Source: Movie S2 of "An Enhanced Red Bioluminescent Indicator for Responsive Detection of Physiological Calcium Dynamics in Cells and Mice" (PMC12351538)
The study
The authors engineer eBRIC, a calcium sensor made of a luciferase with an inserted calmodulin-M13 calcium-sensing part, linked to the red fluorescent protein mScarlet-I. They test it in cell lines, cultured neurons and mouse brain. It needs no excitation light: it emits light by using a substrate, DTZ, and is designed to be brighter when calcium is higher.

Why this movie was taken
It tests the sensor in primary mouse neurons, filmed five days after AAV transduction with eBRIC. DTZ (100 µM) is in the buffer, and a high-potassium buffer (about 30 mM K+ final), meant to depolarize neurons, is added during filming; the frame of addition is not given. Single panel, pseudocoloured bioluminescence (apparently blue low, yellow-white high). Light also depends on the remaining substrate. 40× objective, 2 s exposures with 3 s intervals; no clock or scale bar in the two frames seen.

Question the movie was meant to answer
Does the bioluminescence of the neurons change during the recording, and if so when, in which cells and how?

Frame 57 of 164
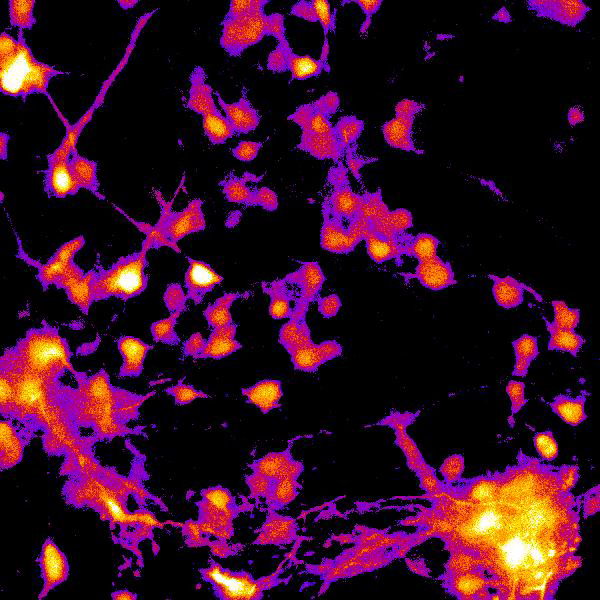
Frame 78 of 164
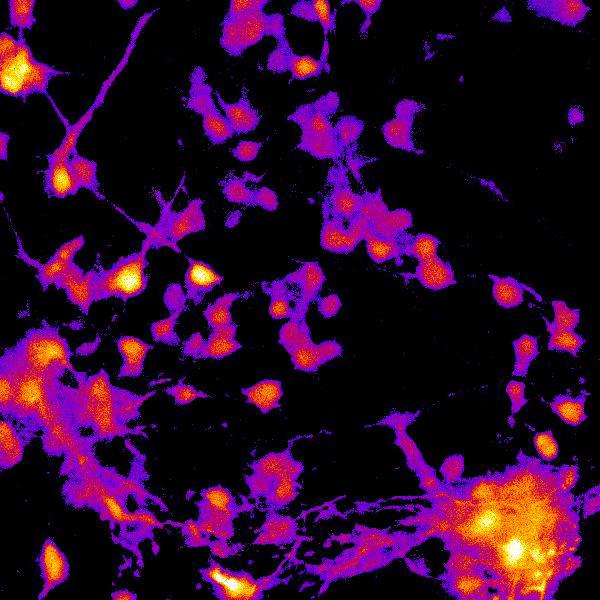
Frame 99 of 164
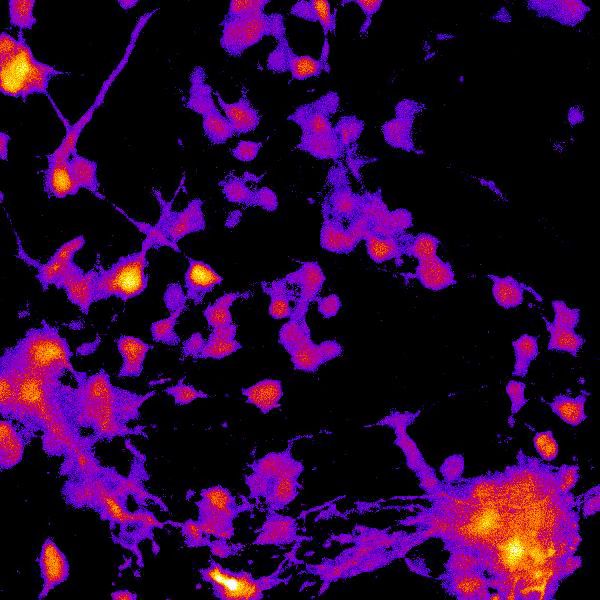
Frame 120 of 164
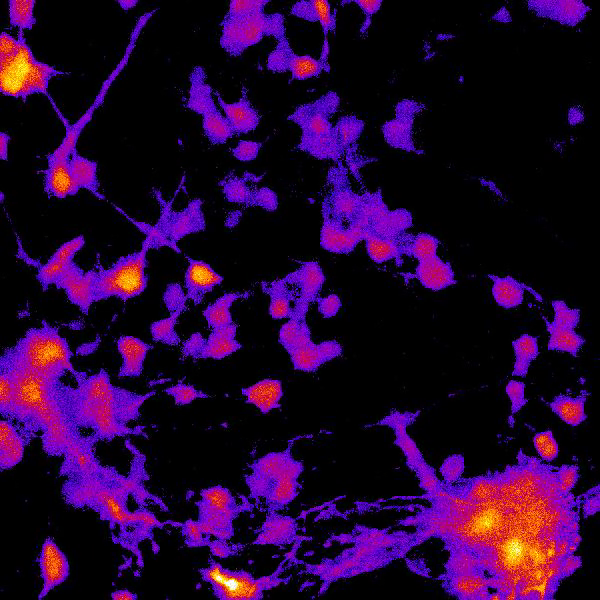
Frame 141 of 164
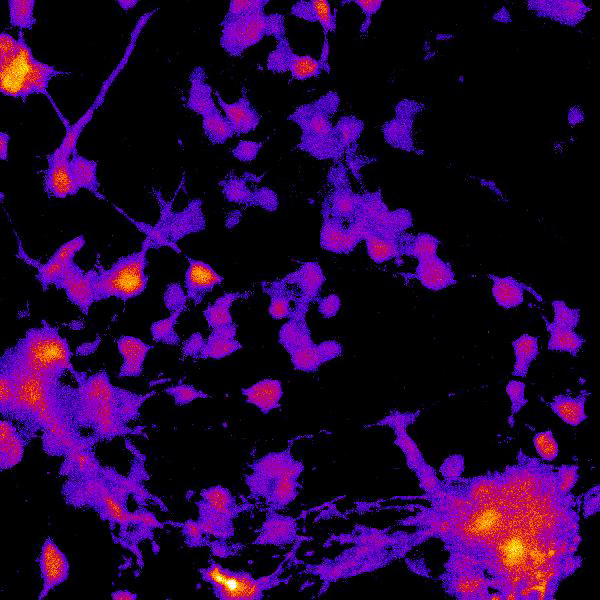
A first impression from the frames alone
A tiny compartment flashes repeatedly while neighbouring somata stay silent in high potassium. Seen: the spot is conspicuous at frame 131 and not at 126 or 136. Full-sequence notes record flashes at frames 49-55, 75-77 and 130-134, with no matching change in either soma. Established: sustained depolarization tends to inactivate sodium channels and silence spiking, so spontaneous somatic firing is not an obvious source. Inference: a varicosity, spine cluster, growth cone or thin glial process generates local transients by store release, channel reopening or transmitter input. The irregular intervals argue against a periodic display artefact. Such events in maintained high potassium are not explained by the background.

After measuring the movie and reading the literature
A tiny bead flashes while neighbouring neurons fade
In one film of mouse neurons flooded with potassium, a single bead about 2.5 micrometres wide lit up again three times, for roughly 9 to 21 seconds each, while the three cell bodies beside it kept fading smoothly; whether calcium caused the flashes was not tested.

What could not be tested comes first. No calcium-insensitive control, marker, drug or second neuron movie exists here, so the cause, the cell type and the role of potassium are open. What is seen is one bead with three events.

High potassium lights every measured soma five- to seven-fold between frames 30 and 31, and the light then fades smoothly. Against that fade, a bead about 2.5 µm across, just below the upper-central cluster and visible from the first frames, brightens three more times: frames 49-55, 75-77 and 130-134. Each event adds half to two thirds over the local baseline and ends; the last rises within one 3 s frame. The first reader's frames were right in 3 of 3.

The usual artefacts do poorly. The grid matches native binned pixels, so 15-22 pixels at half maximum is no flickering pixel. The events share a centre within about a pixel, with no drift. Light is added, without a dark ring, which disfavours focus change. Codec steps exist at frames 79-80, but no onset falls there. In a whole-field search the bead holds the top three places, and a strict local detector finds these three events alone. Against this, a luma-only decoding gave much weaker events, and one random point reached z 8.6.

All three adjacent somata stay within 3%, and sites rising in all three windows number 9, against 7 and 11 by chance. So the event is local within this field. It is not shown to be autonomous: the published image reveals a dense neurite mesh hidden in the movie, and the parent may lie outside or be glial.

I favour a local calcium rise in a varicosity, growth cone or filopodial tip (about 70%). The bead's potassium response also fades fast, at the 4th percentile of peak-matched points, as a small compartment might, though the patch above is nearly as fast.

The source paper plots only whole-cell means. The nearest opened paper describes varicosity hotspots, one persisting under spike and glutamate block; growth-cone waves need no depolarization or voltage-gated channels, and filopodial oscillations use store-operated entry. Survival in high potassium is thus less surprising than the first reader thought. What remains new is one bead doing this during sustained potassium, seen by bioluminescence: a lead for the raw stacks.

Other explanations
1. Spikes or calcium invading from a distant or out-of-field parent cell (about 15%, counted within the 70% calcium reading). For: hidden mesh. Against: in-field co-active sites 9 versus 7 and 11 in shifted controls. Out-of-field parent not testable.
2. Local non-calcium light change: substrate entry or luciferase redistribution (12%). For: light = calcium × substrate × enzyme. Against: quick return three times. Needs calcium-insensitive luciferase; not excluded. A brief membrane leak would also admit calcium.
3. Bead moving in depth or focus change (8%). Against: net light gain, no dark ring, fixed centre, flat neighbours. Light lost below the display's black level could hide a halo, so not fully excluded.
4. Particle visiting the same site (5%). Against: bead visible between events, centroids within ~1 px.
5. Video compression or display step (3%). For: such steps occur at 79-80. Against: onsets at 49, 75, 130; blob not block-shaped.
6. Blinking camera pixel or cosmic ray (<1%). Against: 15-22 native pixels for several frames.

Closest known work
NEAREST, PMC5895056 (opened): cultured hippocampal neurons, local hotspots in varicosity-like and growth-cone-like structures, sudden jumps in activity state, one local event persisting in TTX/CNQX/APV. Same: small structure, local, irregular, long. Left as new here: sustained high K+ and bioluminescent readout, one bead.
PMC4061854 (opened): growth-cone calcium waves, >150% of baseline, rise 3-40 s, total 21-203 s, independent of depolarization and voltage-gated channels. Same: local, similar size. Differs: E2 and E3 are shorter than its range, growth-cone identity unknown, E3 rises within a frame.
PMC3907062 (opened): store-operated (STIM1/TRPC1) oscillating filopodial entries in Xenopus growth cones, independent of the cone's own transients. Differs: fast, membrane sensor, normal saline.
PMC10842353 (opened): store-derived spontaneous bouton transients, ~0.01-0.05/ROI/min; this bead, picked because active, gave 3 in ~6.7 min. 
PMC7438061 (opened): store-dependent local transients in oligodendrocyte branches, not blocked by VGCC blockers; glial alternative.
PMC12791009 (opened): bioluminescent CaBLAM, 30 mM KCl in neurons and subcellular imaging; no bead events in the passages read.
PMC7711227 (search abstract only): high-K+ method review.
Nine searches found no report of isolated recurring bead transients in maintained high K+; not exhaustive.

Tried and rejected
First crop was the wrong cluster; full frames found the spot. Luma-only decoding is non-monotone, replaced by red+green. Unrestricted search swamped by dark-pixel false positives, redone with level limits and pooled noise. Frame 79-80 events elsewhere rejected as probable codec steps. HeLa z-search swamped by whole-cell oscillations, replaced by a local-only detector that recovers E1-E3 in the main movie. My saturation check in a check is uninformative (decoded values cap near 230); the matched-peak comparison replaces it. The possible co-response of the thin process below was tested and is within chance.

